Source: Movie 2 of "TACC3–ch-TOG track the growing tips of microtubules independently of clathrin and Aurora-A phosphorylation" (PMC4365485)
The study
The authors use live-cell imaging of human cell lines to ask where the protein TACC3 sits on microtubules and how it behaves there, and how this relates to its partners ch-TOG and clathrin, in dividing and non-dividing cells.

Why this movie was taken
It is part of the basic description of TACC3 in living cells, here in mitosis. It shows one RPE1 (human retinal pigment epithelial) cell transiently expressing GFP-TACC3 (green) and stably expressing EB3-tdTomato (red), a marker of growing microtubule plus-ends; yellow is overlap. The movie legend says EB1, but the main text and figure say EB3. Single merged panel, spinning disk confocal, 100x objective, both channels captured simultaneously with two cameras, one frame per second for about 1 min (56 frames in the file; playback 10 fps). No clock, labels or scale bar are visible in the frames supplied.

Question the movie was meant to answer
Where is GFP-TACC3 in a mitotic cell, does its signal move over time, and how does it relate to the EB3 signal?

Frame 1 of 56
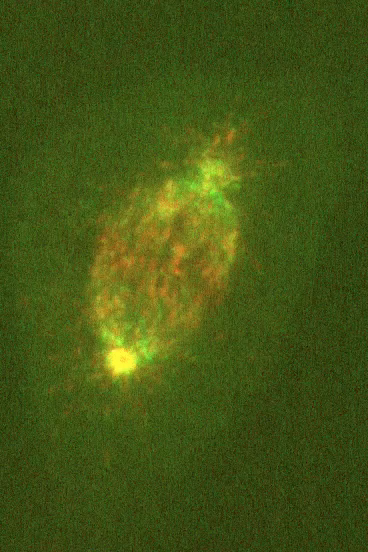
This RPE1 cell is in mitosis with a bipolar spindle already built, probably in metaphase, though the chromosomes are unlabelled. GFP-TACC3 is concentrated on the microtubule bundles that spread from each pole and falls to about half that level in a band across the spindle middle. EB3-tdTomato continues through that band. The simplest reading is two sets of kinetochore fibres ending on chromosomes lined up at the equator. In other work, Aurora A phosphorylates TACC3, which then binds clathrin and the polymerase ch-TOG in a complex that crosslinks and stabilises kinetochore microtubules (PMC4489650).

EB3 recognises the freshly polymerised cap of a microtubule, so its short flecks inside the spindle mark plus-ends where tubulin is being added. Flecks outside the poles are consistent with growing astral microtubules. Both markers are intense at one centrosome, a major nucleation site; the other pole is fainter and more diffuse, probably because the tilted spindle carries it out of the confocal plane. Mixed signal cannot establish shared binding where microtubules are this dense.

A single frame cannot show growth. At one frame per second, the test is whether TACC3 stays on stable bundles, or whether some of it travels with EB3 on growing tips.

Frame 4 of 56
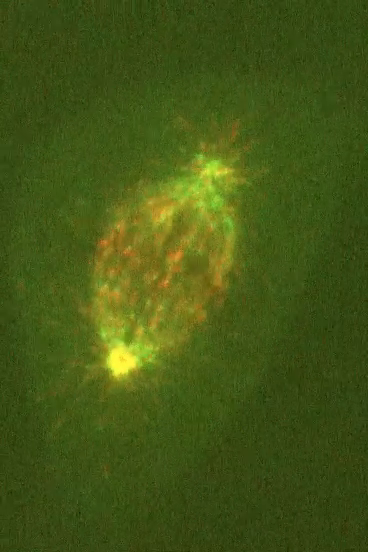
Over these three seconds the spindle holds its bipolar shape while EB3 redistributes within it, as expected if microtubule tips grow through a steady framework. Several EB3 flecks in the half-spindle of the brighter pole move away from that pole, toward the spindle middle, at about 1.5 to 2% of the spindle length per second. That would be roughly 0.2 to 0.3 µm/s if this spindle is 12 to 14 µm long, so they are probably single growing plus-ends. Rays outside the poles also become clearer, probably astral plus-ends growing outward. A bright EB3 cluster near the spindle middle stays almost in place, perhaps successive tips polymerising in one bundle or growing kinetochore-fibre ends.

GFP-TACC3 keeps its broad hold on the pole-proximal fibres, so this population is persistent, although individual molecules could still exchange. On top of it, the moving EB3 flecks carry a weaker local rise in TACC3, lying slightly ahead of the EB3 peak. This is the first hint that some TACC3 sits at growing tips. The fainter pole now resolves as a compact focus with rays, probably from a slight focus change or image compression rather than new nucleation.

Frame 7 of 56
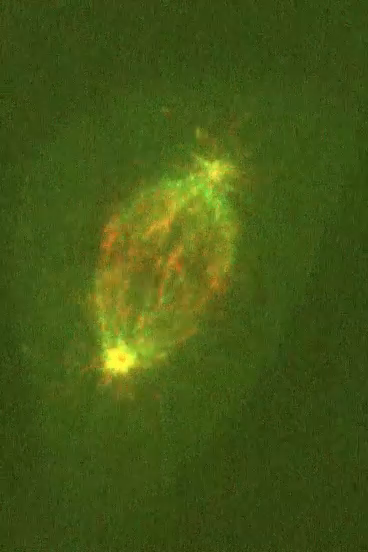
The astral microtubules turn over within seconds while the spindle body holds. The EB3 rays outside the fainter pole thin out, because EB3 leaves a tip within seconds once growth stops; tips growing out of the thin optical section would look the same. Inside the spindle, the EB3 flecks are rearranged mostly into short streaks aligned with the pole-to-pole axis, and some near the brighter pole keep moving away from it, as single growing tips should. The central cluster stays put but lengthens, which fits several plus-ends growing along one bundle more than a single travelling comet.

GFP-TACC3 still coats the pole-proximal fibres and the spindle edge. A small spot beyond the fainter pole carries TACC3 almost as strongly as EB3 and shifts outward over the last two frames. It could be TACC3, perhaps with ch-TOG, on a growing astral tip, away from the dense bundles that confuse the picture inside the spindle. Two positions do not make a track, though, and a chance overlap or a small detached TACC3 cluster remains possible.

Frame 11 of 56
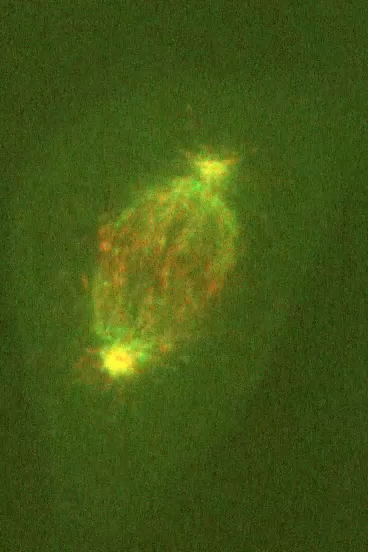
The spindle keeps its shape while the sites of microtubule growth inside it change. The persistent EB3 cluster near the middle fades over these four seconds, as does the bright EB3 streak running from the fainter pole. Their fading suggests that groups of plus-ends paused, began shortening or left the optical section, so these were temporary growth sites rather than fixed structures.

Just outside one flank, a short EB3 streak moves away from the brighter pole through the last three frames at about 2.5% of the spindle length per second, faster than most tips inside. It is probably one astral tip growing past the spindle, and its TACC3 signal is very weak against its EB3. Tips therefore differ in how much TACC3 they carry, at least at this sensitivity.

GFP-TACC3 holds its pattern, outlining the spindle edge and fibres just inside both poles, which fits binding along longer-lived bundles. The two-marker spot beyond the fainter pole edges a little farther out and then fades within two seconds. Its short path fits an astral tip carrying TACC3 but is too brief to prove one; a tip leaving focus would fade the same way.

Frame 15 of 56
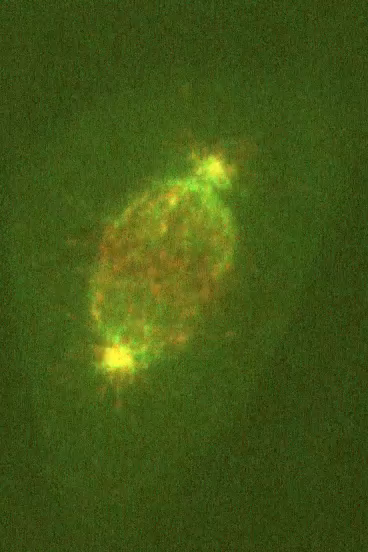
Microtubule growth keeps moving from site to site while the TACC3-bearing framework stays put. The clearest event starts just inside the fainter pole, where a compact EB3 spot moves away from the pole through the last three frames. Over the same frames TACC3 brightens at that spot until it nearly matches EB3. This is the best evidence so far for TACC3 on a growing tip, though the tip also runs among TACC3-coated fibres.

Not every EB3 spot carries TACC3. An intense EB3 spot at the spindle edge near the equator barely moves for about three seconds and has almost no TACC3 before it dims, so the match at the other spot is not simply EB3 signal spilling into the TACC3 image. The spot may be several tips growing at the end of one bundle. Along the flank near the brighter pole, a small EB3 spot lengthens into a streak, and the astral rays turn over, those at the brighter pole now pointing more directly away from the spindle. The tip outside the flank is lost after four or five seconds of steady growth.

GFP-TACC3 still outlines the spindle edge and pole-proximal fibres.

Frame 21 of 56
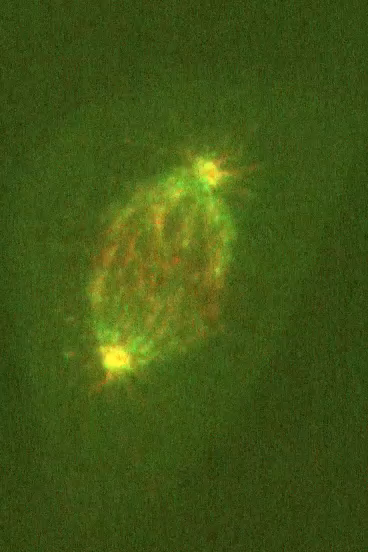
Growing plus-ends travel through the spindle from both poles while its fibres stay in place. The two-marker spot that left the fainter pole keeps moving toward the spindle middle for the whole six seconds, at almost 2% of the spindle length per second, as a growing microtubule tip should. At the start TACC3 is as strong as EB3 on it; after about two seconds TACC3 drops to a quarter or a half of the EB3 signal while EB3 carries on. TACC3 therefore rides this tip for part of its run. It then either leaves the tip or had been boosted by the TACC3-rich fibres near the pole. Along one flank, another EB3 tip moves away from the brighter pole, again with TACC3 beside it.

Astral growth shifts at the fainter pole: short EB3 rays fan out first, then a longer ray reaches away from the spindle. A ray also extends outward from the brighter pole. In the half-spindle near the fainter pole, separate fibres with darker gaps between them become clearer, perhaps because a slight focus change reveals bundles already there. A small spot beside the brighter pole shows both signals, but its path is not established. Most TACC3 remains on the fibres.

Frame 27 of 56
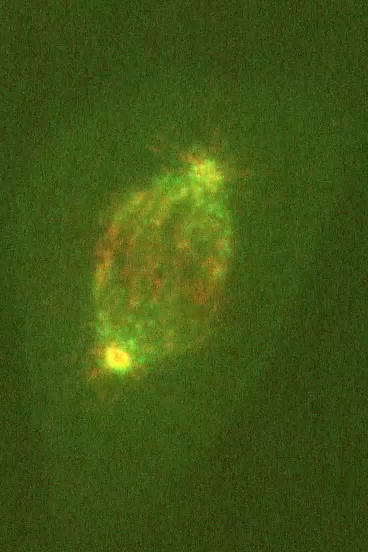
Plus-ends growing from opposite poles now meet along one flank. One EB3 spot advances from the brighter pole's side and another comes down from the fainter pole's side; over about three seconds they converge into a single bright streak, which then holds position and weakens. Antiparallel tips growing into an overlap would look like this, and TACC3 coats the bundle they follow. The tip from inside the fainter pole runs on until about frame 25, fading roughly a third of the way along the spindle. It has been followed for about twelve seconds, the longest single run so far, with weak TACC3 on its later part.

A second two-marker structure behaves differently. At the inner end of a fibre in the half-spindle near the fainter pole, a rounded spot carrying TACC3 and EB3 holds position for about three seconds before fading. It may be the end of a kinetochore fibre, with plus-ends polymerising at an attached chromosome, or a bundle seen end-on as it tilts through the focal plane. The neighbouring fibres blur too, so a focus change probably contributes.

The spot beside the brighter pole disappears without an outward track. Astral EB3 rays at the fainter pole change direction, while most TACC3 stays on the pole-proximal fibres and spindle edge.

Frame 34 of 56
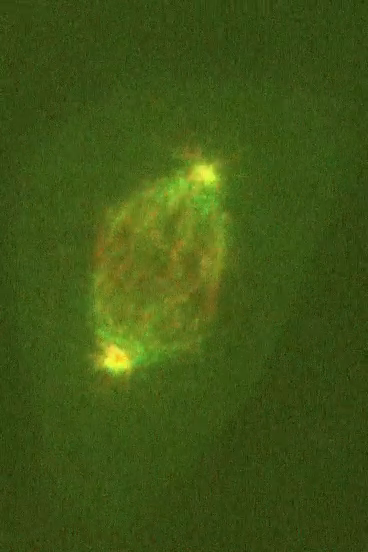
The spindle keeps its bipolar shape while plus-end growth shifts from one bundle to another. The bright EB3 streak along one flank fades within about four seconds, so the meeting of tips noted earlier was a short burst, or its tips left focus. Another EB3 streak sharpens deep in the half-spindle near the fainter pole, aligned with the spindle axis, then softens without a clear advance. Several tips growing along one bundle, perhaps a kinetochore fibre, would look like this.

Most GFP-TACC3 does not follow these bursts. It stays concentrated on the fibres just inside both poles, and a TACC3-rich bundle leaving the brighter pole along the spindle edge becomes more continuous. The fainter pole also tightens into a compact focus carrying both markers, more likely a small focus or tilt change than new recruitment. Fewer tips can be followed than before, partly because fine spots are blurred here. A small two-marker spot just inside the fainter pole seems to shift slowly away from it until about frame 31, but it lies among dense TACC3 fibres, so it adds little to the tip-tracking case.

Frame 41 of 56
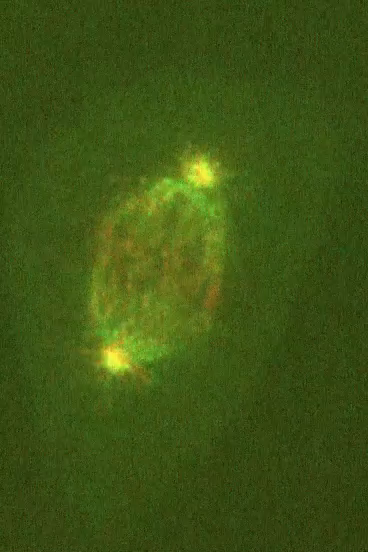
Growth restarts on a few fibres while the spindle keeps its form. Along the flank facing away from both centrosomes, an EB3 streak strengthens near the spindle equator over the last two or three seconds and holds its position. It lies at and just beyond the point where the TACC3-coated bundle from the fainter pole ends, and TACC3 on the streak itself is weak. Plus-ends growing at or past the end of a kinetochore fibre would give this arrangement, and successive tips polymerising there explain a fixed streak better than a lone comet. Meanwhile, the deep streak from the previous interval fades.

At the brighter pole, a short EB3 ray appears beside the spindle and seems to reach slightly farther out, probably one or more astral tips growing from the centrosome. TACC3 shows at most a weak trace of it.

Near the fainter pole, GFP-TACC3 now outlines a crescent of converging fibres, with a dimmer gap separating much of it from the rounded, two-marker centrosome. This suggests spatially distinct fibre and centrosomal TACC3 pools. Because the pole also broadens, slight tilt or focus change probably exposes the gap; real detachment of fibres cannot be inferred.

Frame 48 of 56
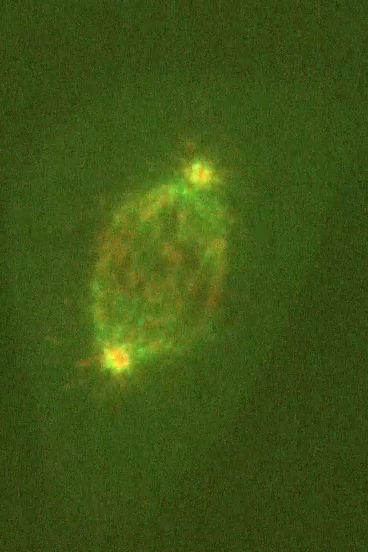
The fibres beside the fainter pole again carry GFP-TACC3 almost up to the centrosome, and the dim gap of the last note narrows within about two to four seconds. That is quick for fibres to be rebuilt while the spindle keeps its shape, so tilt or focus change is the likelier cause, and the gap is now weaker evidence for separate fibre and centrosomal TACC3 pools.

Astral growth has shifted. The ray reaching out beside the brighter pole is lost, and EB3 flecks now lie on its outer side. At the fainter pole a short EB3 ray emerges late and becomes a fleck set slightly apart from the centrosome, as expected if EB3 marks a young tip and leaves the older lattice behind. TACC3 is visible on this fleck too, so an astral tip outside the dense spindle can apparently carry it.

Inside the spindle, the flank EB3 streak at the equator lasts six or seven seconds in all, then thins in place, while an EB3 patch strengthens near the middle without travelling. The broad TACC3 pattern follows neither change.

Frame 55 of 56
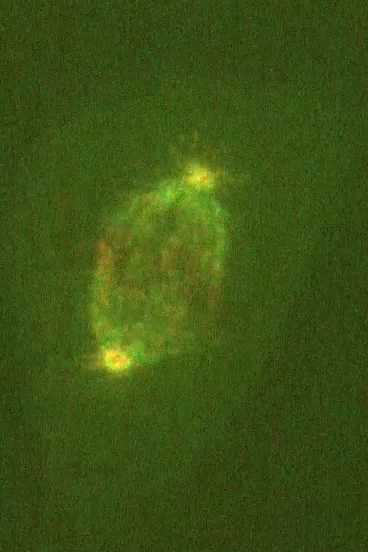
Plus-end growth shifts to another outer bundle, with no sign of anaphase elongation: the projected distance between the poles is now about 6% shorter than at frame 11. A modest shortening or further tilt of the spindle could cause that. Over the last two or three seconds EB3 builds along the flank on the brighter pole's side and stays in place, probably as several tips grow along a fibre already coated with TACC3. The central EB3 patch holds until about frame 50, then narrows to a spot carrying both markers and slides slowly toward the brighter pole before softening. It covers about 4% of the spindle length in four seconds, slower than most single tips followed earlier. A growing kinetochore-fibre end, or a bundle shifting as a whole, fits this better than a free comet.

The EB3 flecks beyond the brighter pole are lost within about two seconds, while rays outside the fainter pole fan out anew.

GFP-TACC3 remains on pole-proximal fibres, the spindle edge and both centrosomes. At the brighter centrosome it forms a shell around a dimmer core, whereas EB3 fills the core. Its large-scale distribution is persistent, with the tip-associated signal a small addition to it.

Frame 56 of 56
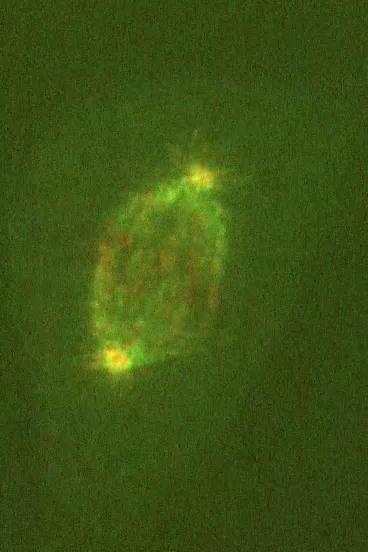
The spindle shows no clear change over this last second, in which a growing tip would advance only about half the length of its own EB3 cap. EB3 still marks the outer bundle on the brighter pole's side, and the far end of that streak stays where it was. The central EB3 patch looks more broken up, within frame-to-frame flicker, and the astral rays at the fainter pole persist.

Across the minute, most GFP-TACC3 stays on pole-proximal fibres, the spindle edge and the centrosomes, leaving a dimmer band at the equator, while EB3 growth sites come and go within seconds. TACC3 binding along longer-lived kinetochore fibres explains this well, and in other work it does so with clathrin and ch-TOG. The persistent pattern does not show that individual molecules are immobile. A second, smaller TACC3 signal moves: EB3 tips growing away from either pole are accompanied by a local TACC3 rise that tends to lie slightly ahead of the EB3. This fits other work in which a separate TACC3 and ch-TOG complex tracks growing microtubule ends in the spindle (PMC11921806). Here the evidence is good but not complete, because fine detail from the two channels is partly mixed in the compressed file.

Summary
This mitotic RPE1 cell keeps a bipolar spindle for about 55 s with no anaphase elongation. The projected distance between the poles falls by about 6% after frame 10, from modest shortening or tilt. TACC3-bearing fibres end on either side of a dimmer band at the equator, which suggests metaphase, although chromosomes are unlabelled.

EB3 binds freshly polymerised ends, so it reports growth. Many EB3 spots can be followed for several seconds, and most move away from the nearer pole, typically at 1.1 to 2% of the spindle length per second (roughly 0.15 to 0.3 µm/s if the spindle is 12 to 14 µm long). One tip runs from inside the fainter pole for about 12 s (frames 13–25). Two tips from opposite sides meet on a flank near frame 25. Other streaks brighten in place, probably several tips on one bundle or kinetochore-fibre ends. Astral rays change repeatedly.

Most GFP-TACC3 stays on pole-proximal fibres, the spindle edge and the centrosomes, where other work places it with clathrin and ch-TOG, crosslinking and stabilising kinetochore fibres (PMC4489650). Individual molecules could still exchange. EB3 fades by about 40% and TACC3 by about 15%, probably mostly photobleaching.

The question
Mostly answered. Location is clear: GFP-TACC3 marks pole-proximal fibres, the spindle edge and centrosomes and is about halved at the equator, while EB3 continues across it (frames 1, 11, 27, 41, 56). The large-scale TACC3 pattern is stable; EB3 redistributes within seconds.

A smaller TACC3 signal does move. Growing EB3 tips carry a local TACC3 rise that travels with them and tends to lie slightly ahead of EB3, whichever pole they leave. The clearest case is the tip in frames 14–16, where TACC3 matches EB3 before weakening. Confidence is moderate, because the compressed file mixes fine detail between the channels. Mixing alone is unlikely to explain it, since some bright EB3 spots have almost no TACC3 (frames 11–14). The paper's interphase movie also shows TACC3 on moving EB3 comets. In other work a TACC3 and ch-TOG complex tracks growing ends in the spindle (PMC11921806).

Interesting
1. TACC3 seems to sit slightly ahead of EB3 on growing tips. ch-TOG protrudes about 100 nm beyond EB1 in interphase HeLa cells (PMC3520847), so TACC3 may ride with ch-TOG at the extreme end. Moderately sure of the direction, not of the distance. Test with uncompressed two-colour TIRF, with and without ch-TOG binding.

2. Tips differ in TACC3. An EB3 tip outside the flank (frames 9–12) and an edge spot (frames 11–14) carry little, while spots beyond the fainter pole (frames 6–8 and 46–48) carry much more. TACC3 occupancy may depend on growth state or microtubule type. Low to moderate confidence, since each was seen for only a few seconds. Test with endogenously tagged TACC3 in lattice light-sheet.

3. At the brighter centrosome TACC3 forms a shell around a dimmer core, while EB3 fills the core. The shell persists late in the movie, when EB3 is no longer saturated, and is not one-sided, so saturation or camera misalignment is unlikely. This agrees with TACC3 lying distal to the mitotic centrosome in other work (PMC11921806). Moderate confidence. Test with super-resolution imaging alongside centriole and pericentrin markers.

4. A TACC3-coated flank bundle ends at the equator while EB3 brightens at and beyond its end (frames 40–46). This may separate a stable kinetochore fibre from ends growing past it. Low confidence without a kinetochore marker; add one.

